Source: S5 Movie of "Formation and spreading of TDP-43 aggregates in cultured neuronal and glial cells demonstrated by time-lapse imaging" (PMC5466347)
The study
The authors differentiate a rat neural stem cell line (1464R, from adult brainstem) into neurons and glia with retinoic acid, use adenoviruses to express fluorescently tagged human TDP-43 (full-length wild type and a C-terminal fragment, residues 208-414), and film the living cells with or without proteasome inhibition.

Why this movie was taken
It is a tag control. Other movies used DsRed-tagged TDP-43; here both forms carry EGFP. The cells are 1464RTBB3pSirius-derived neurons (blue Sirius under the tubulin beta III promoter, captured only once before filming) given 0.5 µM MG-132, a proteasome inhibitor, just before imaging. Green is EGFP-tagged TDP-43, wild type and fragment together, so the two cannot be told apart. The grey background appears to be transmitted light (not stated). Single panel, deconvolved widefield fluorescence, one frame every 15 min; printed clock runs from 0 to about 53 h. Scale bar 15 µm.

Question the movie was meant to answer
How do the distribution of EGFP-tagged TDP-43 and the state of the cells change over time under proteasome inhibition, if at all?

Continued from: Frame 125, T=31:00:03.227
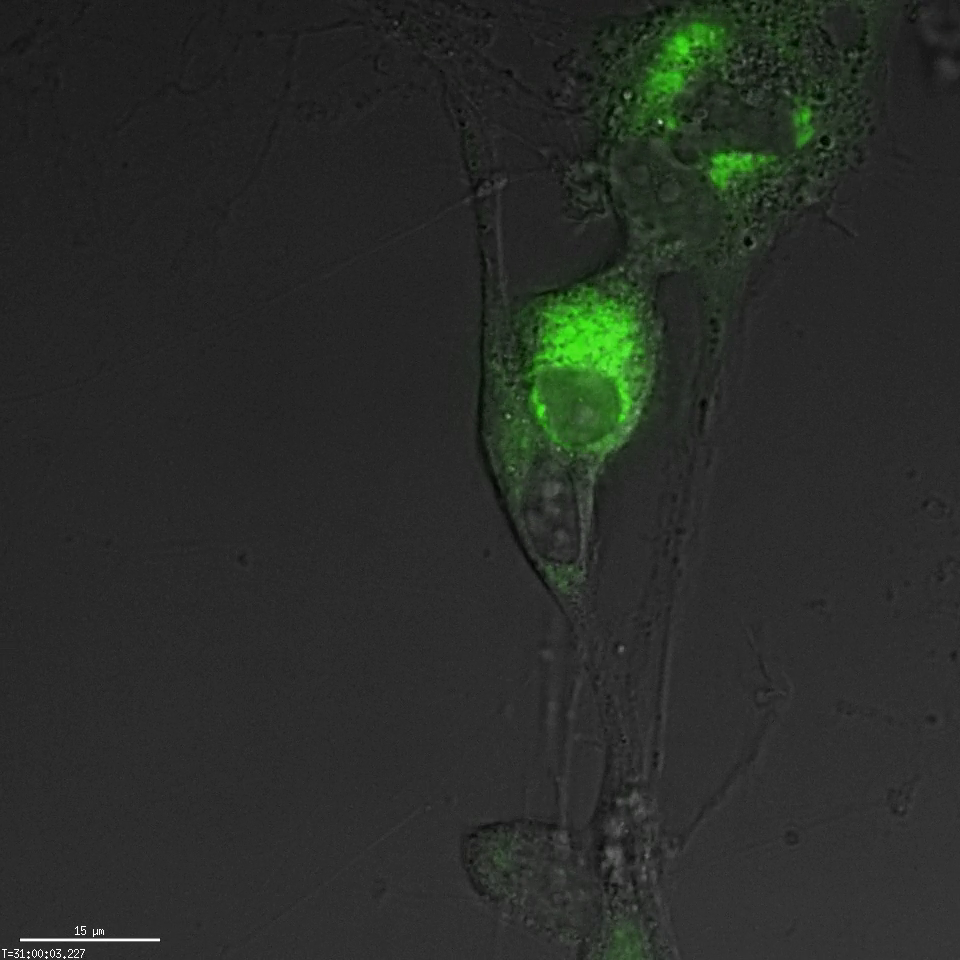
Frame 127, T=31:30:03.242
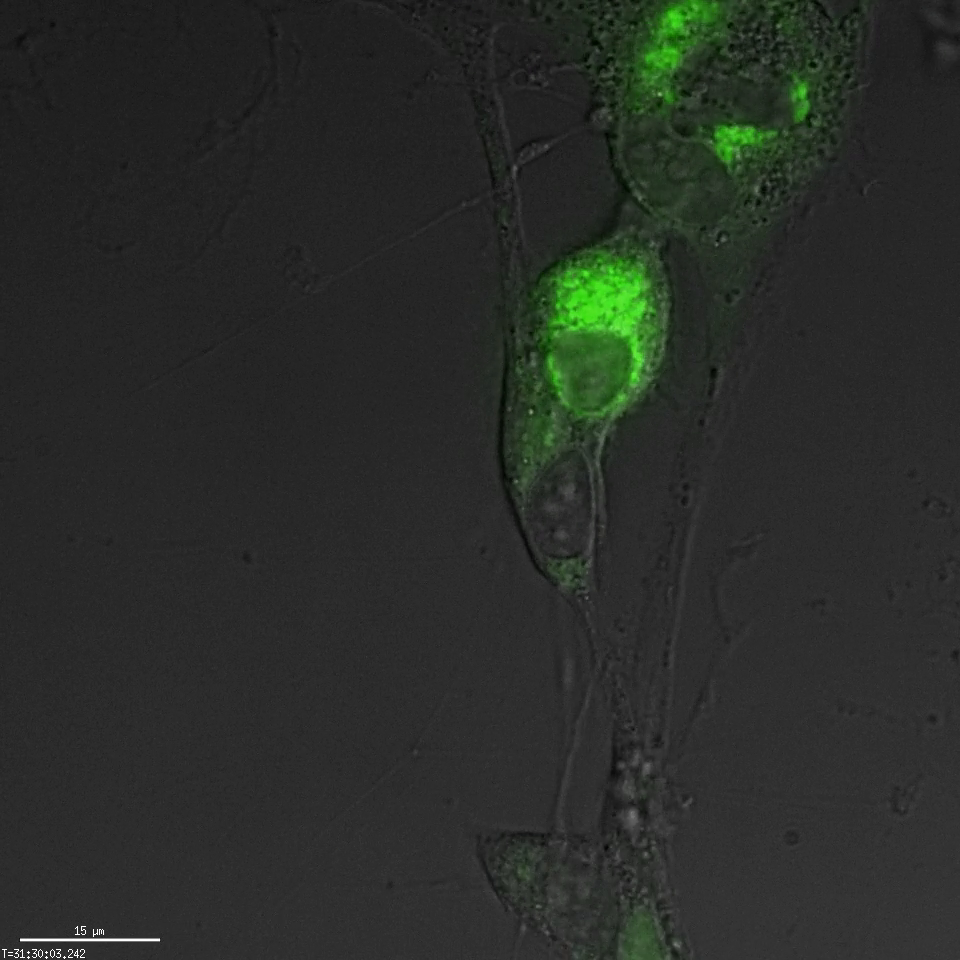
The cell cluster is still pulling itself together along its length, and the neuron carries its EGFP-TDP-43 store with it. The upper cells shift about 3 µm away from the neuron's lower end, and the neuron follows by roughly 4 µm in two similar steps. The weakly labelled adjoining cell moves less, so its cytoplasm and nucleus stretch while the neuron's trailing process is drawn out thin. This fits tension through the stubby bridge, with the lower contacts acting as a brake.

The curled tuft beside the upper nucleus shrinks to a knob on a taut strand, which spans from the upper cell to the adjoining cell's long process. The strand's swelling slides off that process toward the upper cell, so the strand is under load, but either end could still win. The side branch below swings in toward the main bundle, so lateral attachment keeps loosening. The lower motile cell's blunt margin becomes pointed.

The cap stays mesh-like, and the nucleus tapers slightly but keeps its flat face and diffuse label, again giving no sign of nuclear depletion or cell rupture.

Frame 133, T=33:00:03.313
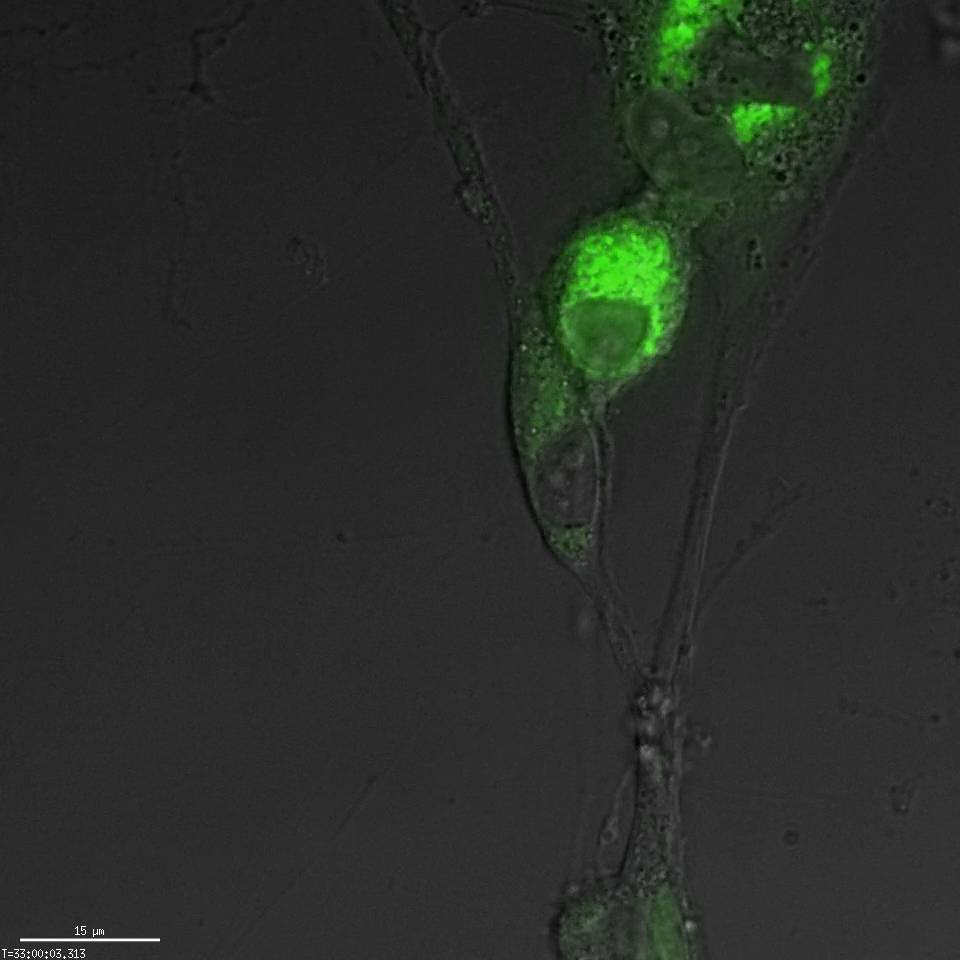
The cell cluster is drawing its processes into a few taut cables, while the neuron's EGFP-TDP-43 store stays essentially unchanged. Below the neuron, loosely parallel neurites zip together into a Y-shaped junction. The granular swelling there moves about 9 µm toward the somata, and the lower motile cell is swept in against the bundle and narrows. Neurite adhesion and contractile tension would together produce this zippering, as they do in other neuronal cultures. The adjoining cell's long upper process also straightens and swings outward.

The strand beside the upper nucleus detaches by about 32.25 h, and its swelling snaps back onto the adjoining cell's long process, so the upper cell's grip was the one that failed.

The neuron and nearest upper nucleus shift together by about 4 µm. The neuron's nucleus loses its taper and rounds while keeping its flat face, suggesting elastic recovery as local strain changes. The cap stays cohesive, nuclear label stays diffuse, and no cell visibly ruptures.

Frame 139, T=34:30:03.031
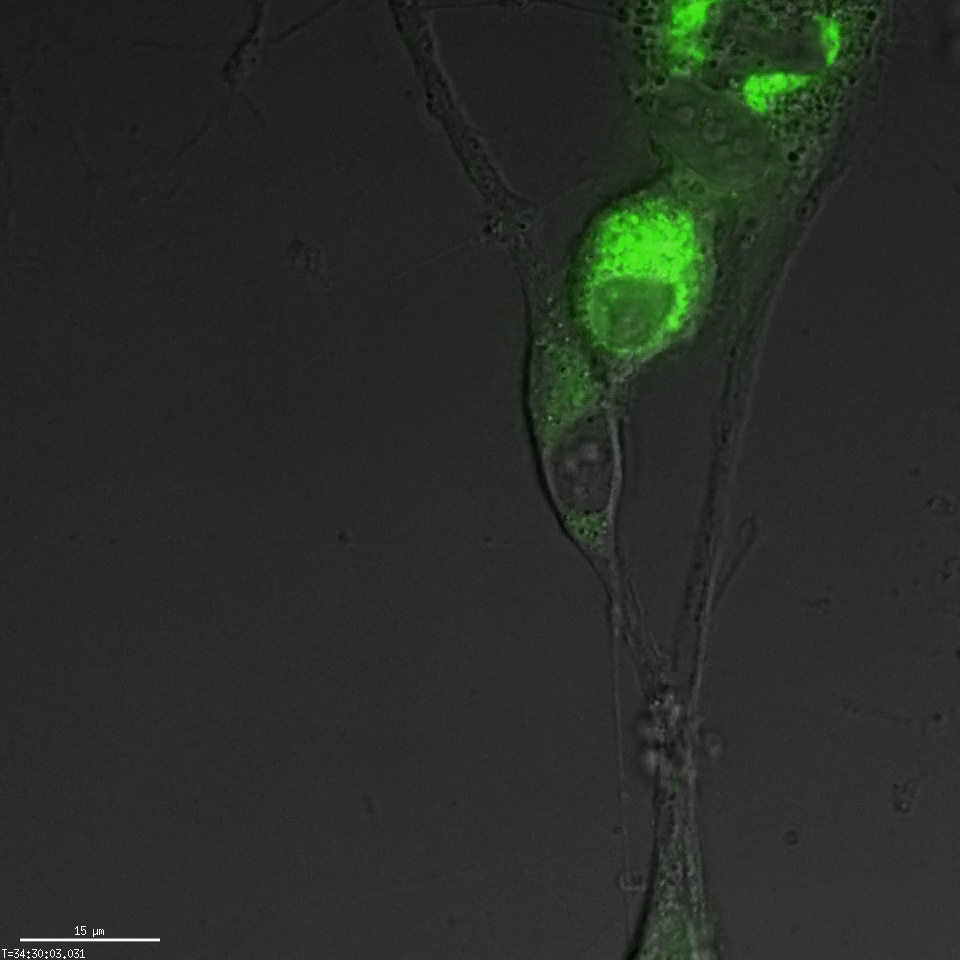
The neuron keeps its EGFP-TDP-43 in the same cohesive juxtanuclear store while the whole cluster stays under tension. It moves about 3.5 µm in step with the nearest upper nucleus, and the adjoining cell follows by only about 2 µm, so mechanical coupling through the bridge persists. The cap keeps its mesh texture and the nucleus its flat face. From about 34 h a few small puncta show over the nucleus on its cap-facing side. They could be the first intranuclear condensates, but cytoplasmic foci lying above or below the nucleus would look the same; diffuse nuclear label remains.

Below, the lower cell slips largely out of view between about 33.75 and 34 h, and the granular swelling at the Y junction shifts about 2 µm after it, reversing its earlier inward travel. The cable is therefore probably pulled from both ends. A side branch folds in against its cable, and the adjoining cell trails a taut strand, probably a retraction fibre. No cell visibly ruptures.

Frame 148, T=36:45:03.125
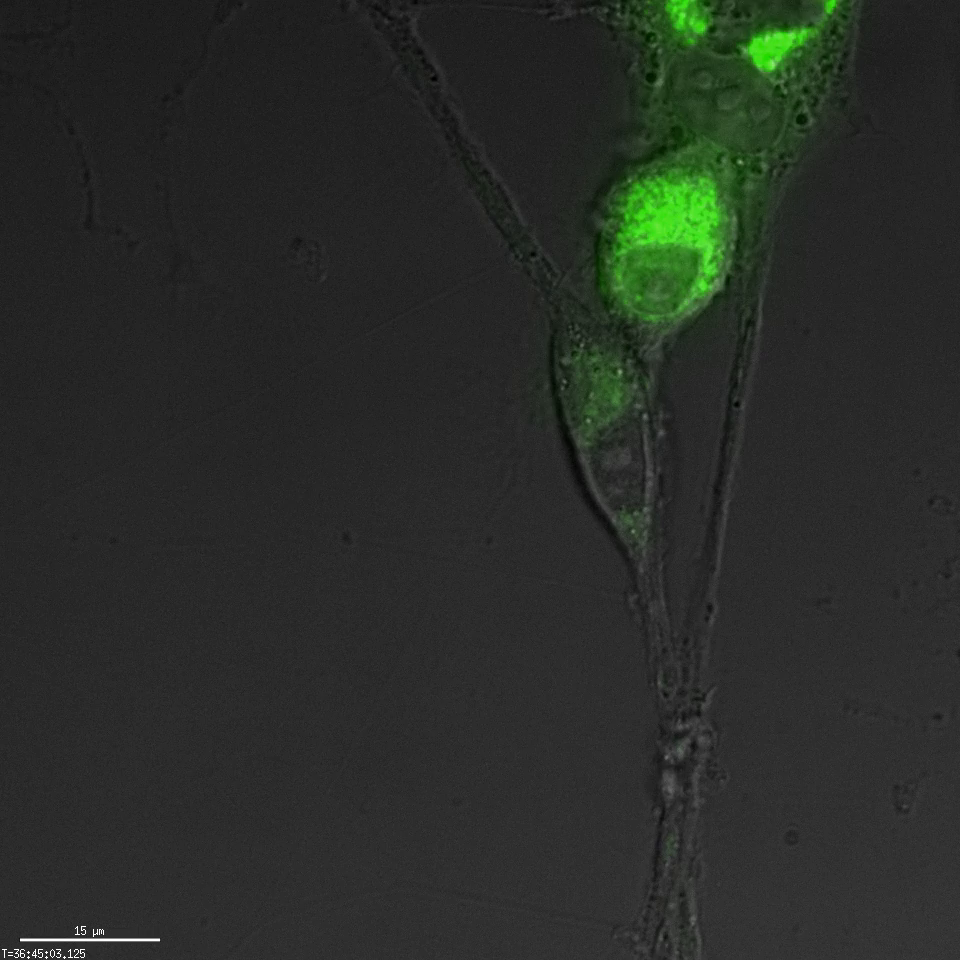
The neuron still holds its EGFP-TDP-43 in one cohesive juxtanuclear store as the cluster tightens along its long axis. It travels about 4-5 µm with the nearest upper nucleus, and the cap keeps its mesh texture and flat nuclear face. The puncta over the nucleus come and go: they are clear to about 35.5 h, thin out around 36 h, and a few show again from 36.5 h, while diffuse nuclear label remains. Such flickering weakens my suggestion of intranuclear condensates. They are probably cytoplasmic foci above or below the nucleus that drift through the focal plane, though small nuclear foci that form and dissolve could look similar.

The adjoining cell swings about 4 µm toward the main axis, and the granular swelling on its upper process slides into the cell's shoulder, leaving a straighter cable. Below, the side branch folds in, the retraction fibre joins the bundle and the remaining lower cell body leaves view, so zippering under tension continues. In an upper cell, one TDP-43 patch compacts into a wedge. No cell visibly ruptures.

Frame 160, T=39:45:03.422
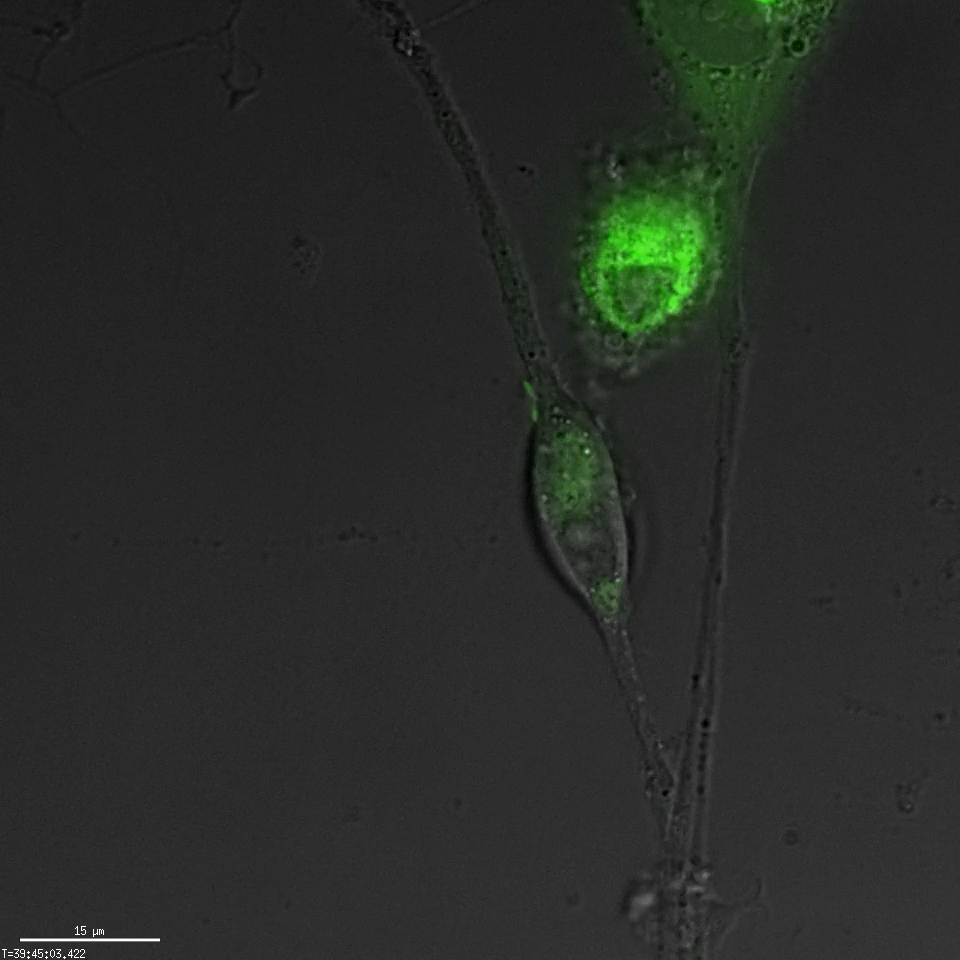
The neuron breaks down from a smooth, labelled cell into a ragged body, probably the start of its death, while its condensed TDP-43 stays in place. Around 37-37.25 h its lower margin throws out knobbly filaments as the adjoining cell slides away, and by about 37.75 h its nuclear outline and nucleolus can no longer be made out. Its EGFP, which had climbed steadily until now, peaks at 37.75 h, slips by about 8% to 39.5 h, then drops another tenth in 15 minutes as a broad granular fringe with little EGFP appears. Accumulation has therefore stopped, and some label may be lost. Cortical blebbing under proteotoxic stress is likely; lifting out of focus would explain some blur and dimming, since its neighbours stay sharp.

A retained cap does not show that the membrane is intact. In a companion neuron under MG-132, nuclear DsRed-TDP-43 vanished within about 75 minutes while the condensed EGFP-fragment cap stayed.

The upper nucleus moves about 6 µm away while the neuron shifts only about 3 µm, so the bridge no longer couples them. The tether to the adjoining cell spans the gap to 39.5 h and is only a faint blur at 39.75 h. That cell becomes a smooth spindle, undamaged.

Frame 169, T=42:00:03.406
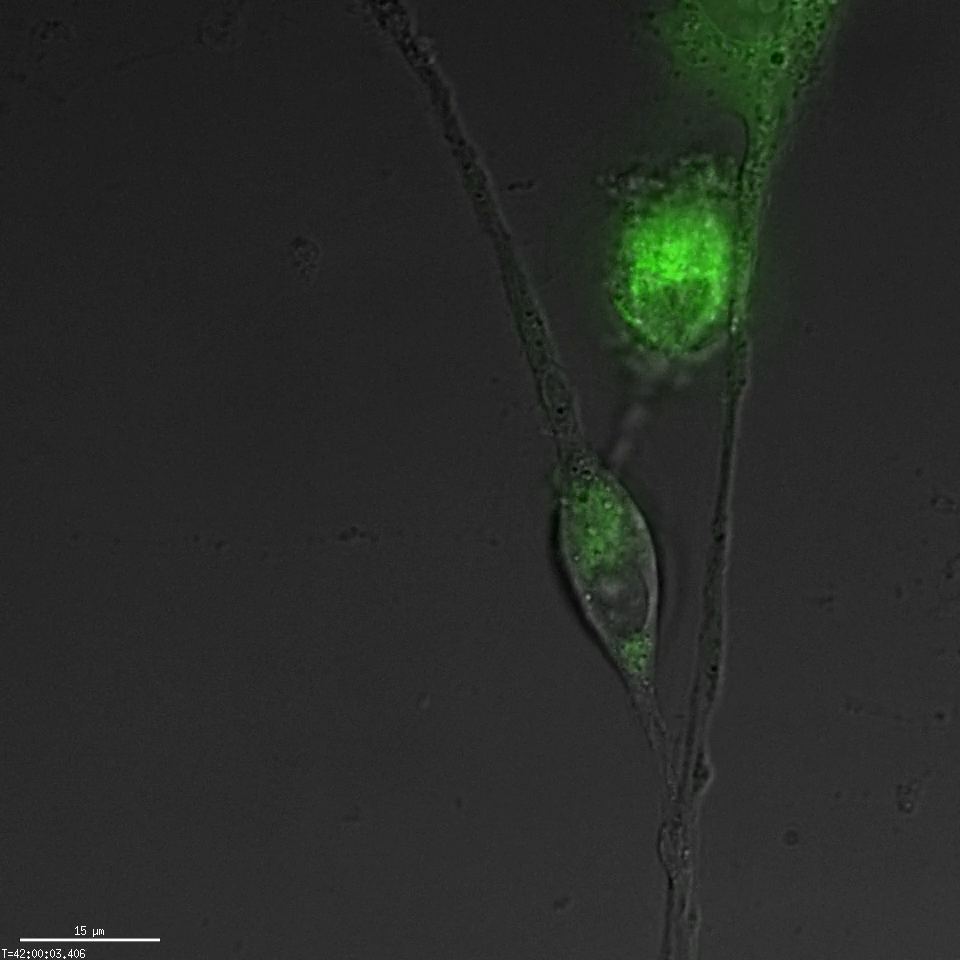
The neuron persists as a rounded, ragged body that no longer gains EGFP-TDP-43. Its signal loses a few more per cent by 40 h and then levels off, after more than a day of steady rise. Its granular fringe persists for over two hours, narrowing on one flank but neither ballooning nor shedding fragments. Slow apoptosis, stalled retraction or a cell that has already died and kept its shape would all look like this. The retained cap does not choose between them, because condensed protein can outlast a leaky membrane. The cap keeps its flat border with the nucleus, but granular signal increasingly covers the nuclear area. Cytoplasm folding over it during rounding seems likelier than nuclear import, though focus may contribute.

A blurred stalk from the neuron's lower end to the adjoining cell is clear from 40 h, so the two are still tethered. Its blur supports the neuron having lifted above the focal plane.

The spindle-shaped adjoining cell, apparently healthy, slides about 7 µm down its cable, with weak EGFP at both ends of its nucleus. The upper cell retreats the other way, its long process tautening beside the neuron.

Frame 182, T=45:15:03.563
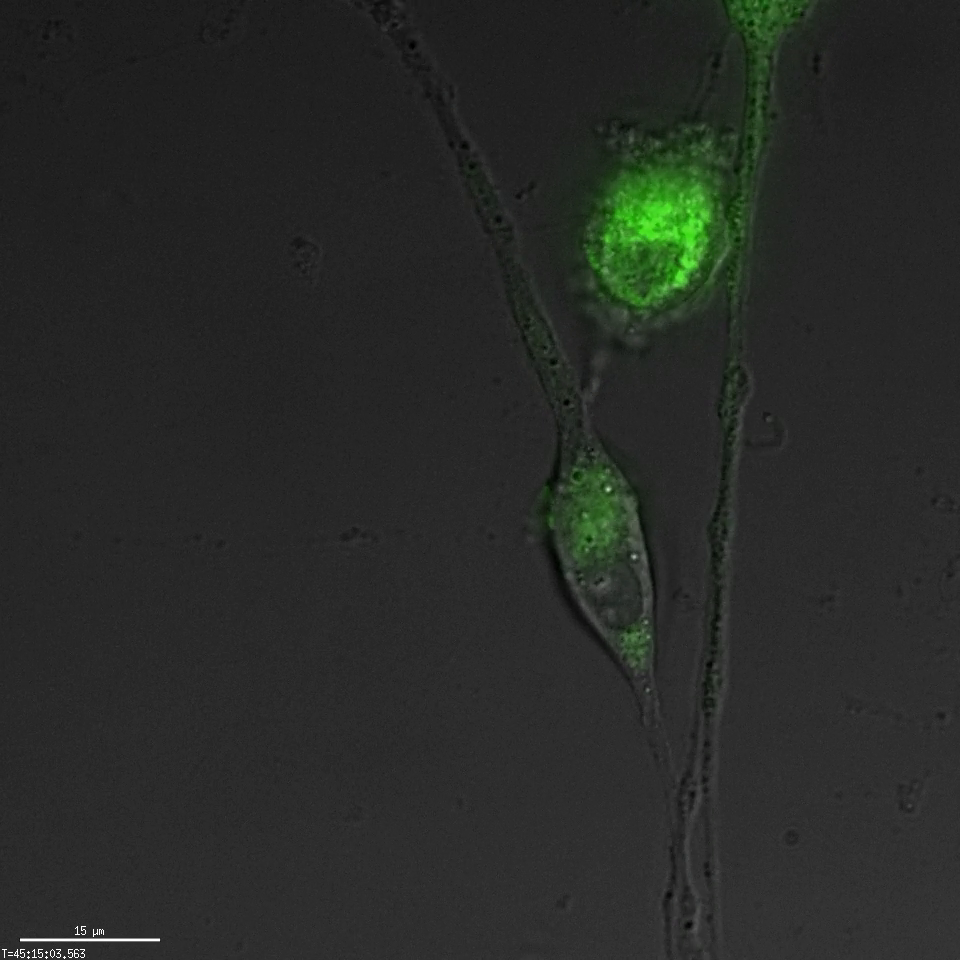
The neuron looks inert rather than recovering: its cap has stopped rearranging and stopped growing. The cap's mesh keeps nearly the same pattern over 3 h, whereas before the injury it was clearly reworked in that time, and the EGFP total stays flat. Arrested transport and synthesis fit a dead or nearly dead cell, as in a companion neuron whose cap likewise froze once its nuclear label was lost; no death marker confirms it. From 43 h the cap repeatedly appears as a bright crescent reaching around one side of a dimmer nucleus, whose border tilts by 45.25 h as though the soma is rolling. Sharpness varies with focus, so nuclear loss is not established, but the reappearing nuclear outline argues against the import I considered earlier. The fringe persists at both ends without fragmentation.

The neuron moves about 4-5 µm, while its stalk shortens and its foot slides up the adjoining cell's process, showing that tethering persists. The upper cell withdraws its broad sheet into a tapered cone, leaving fine strands, and its long process throws off a loop that opens into a curled filament. The adjoining spindle brightens at both ends of its nucleus without comparable damage, so it still makes EGFP-TDP-43.

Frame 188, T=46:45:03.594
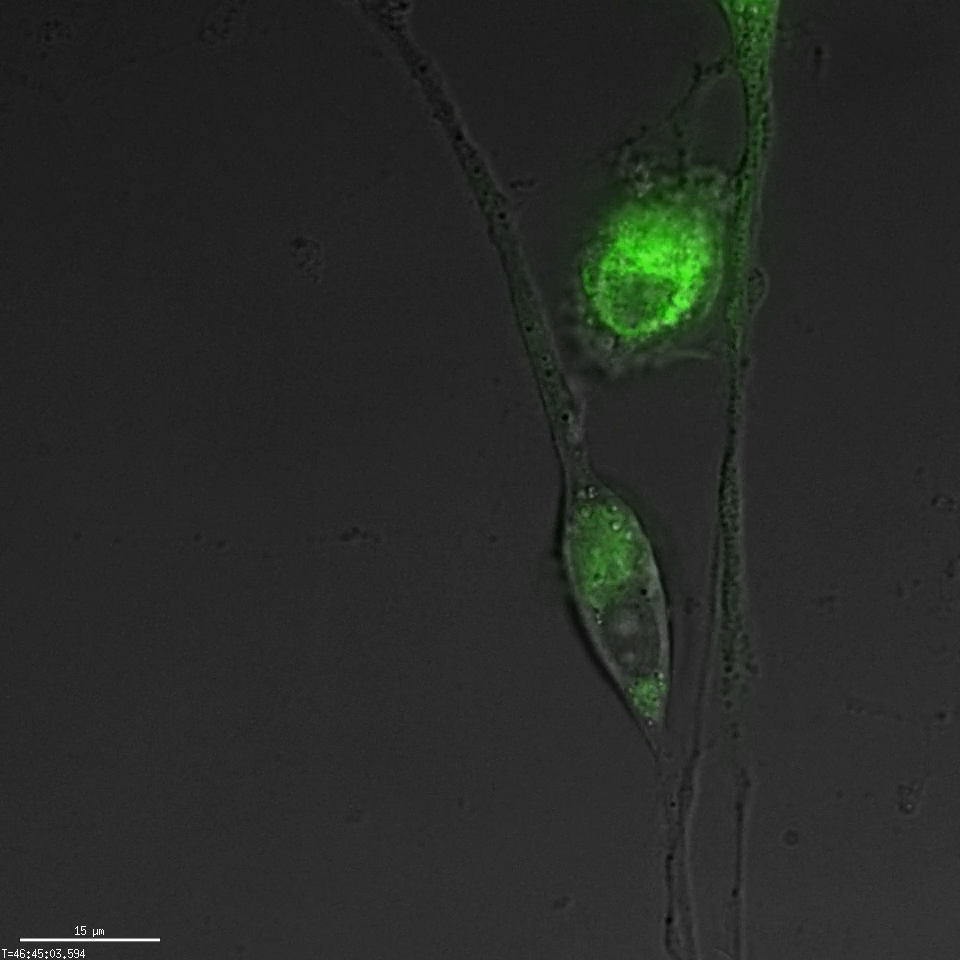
The neuron is swung passively between its neighbours while its EGFP-TDP-43 store stays unchanged. It moves about 4 µm toward the upper cell's long process by 45.75 h, drawing its stalk out long and oblique, swings back about 5 µm by 46.25 h, rises again nearly 3 µm, then drops about 5 µm toward the adjoining cell in the last 15 minutes. Its stalk is then compressed against that cell's process. Repeated reversals fit a tethered body under fluctuating tension better than one release or the neuron's own crawling, with the adjoining cell sliding about 5 µm down its cable adding to the last drop. Beaded strands still run from the fringe to the upper cell's process, probably membrane tethers. The fringe sheds no fragments, and the bright crescent still curves around a dimmer nucleus, so nothing suggests recovery or further condensation.

The upper cell's long process repeatedly extends short side filaments that change within 15-30 minutes, probably filopodia or tethers. Below, the cables part, rejoin and part again, so zippering is reversible. The adjoining cell keeps a clear nucleus between two weakly EGFP-positive poles, with no sign of damage.

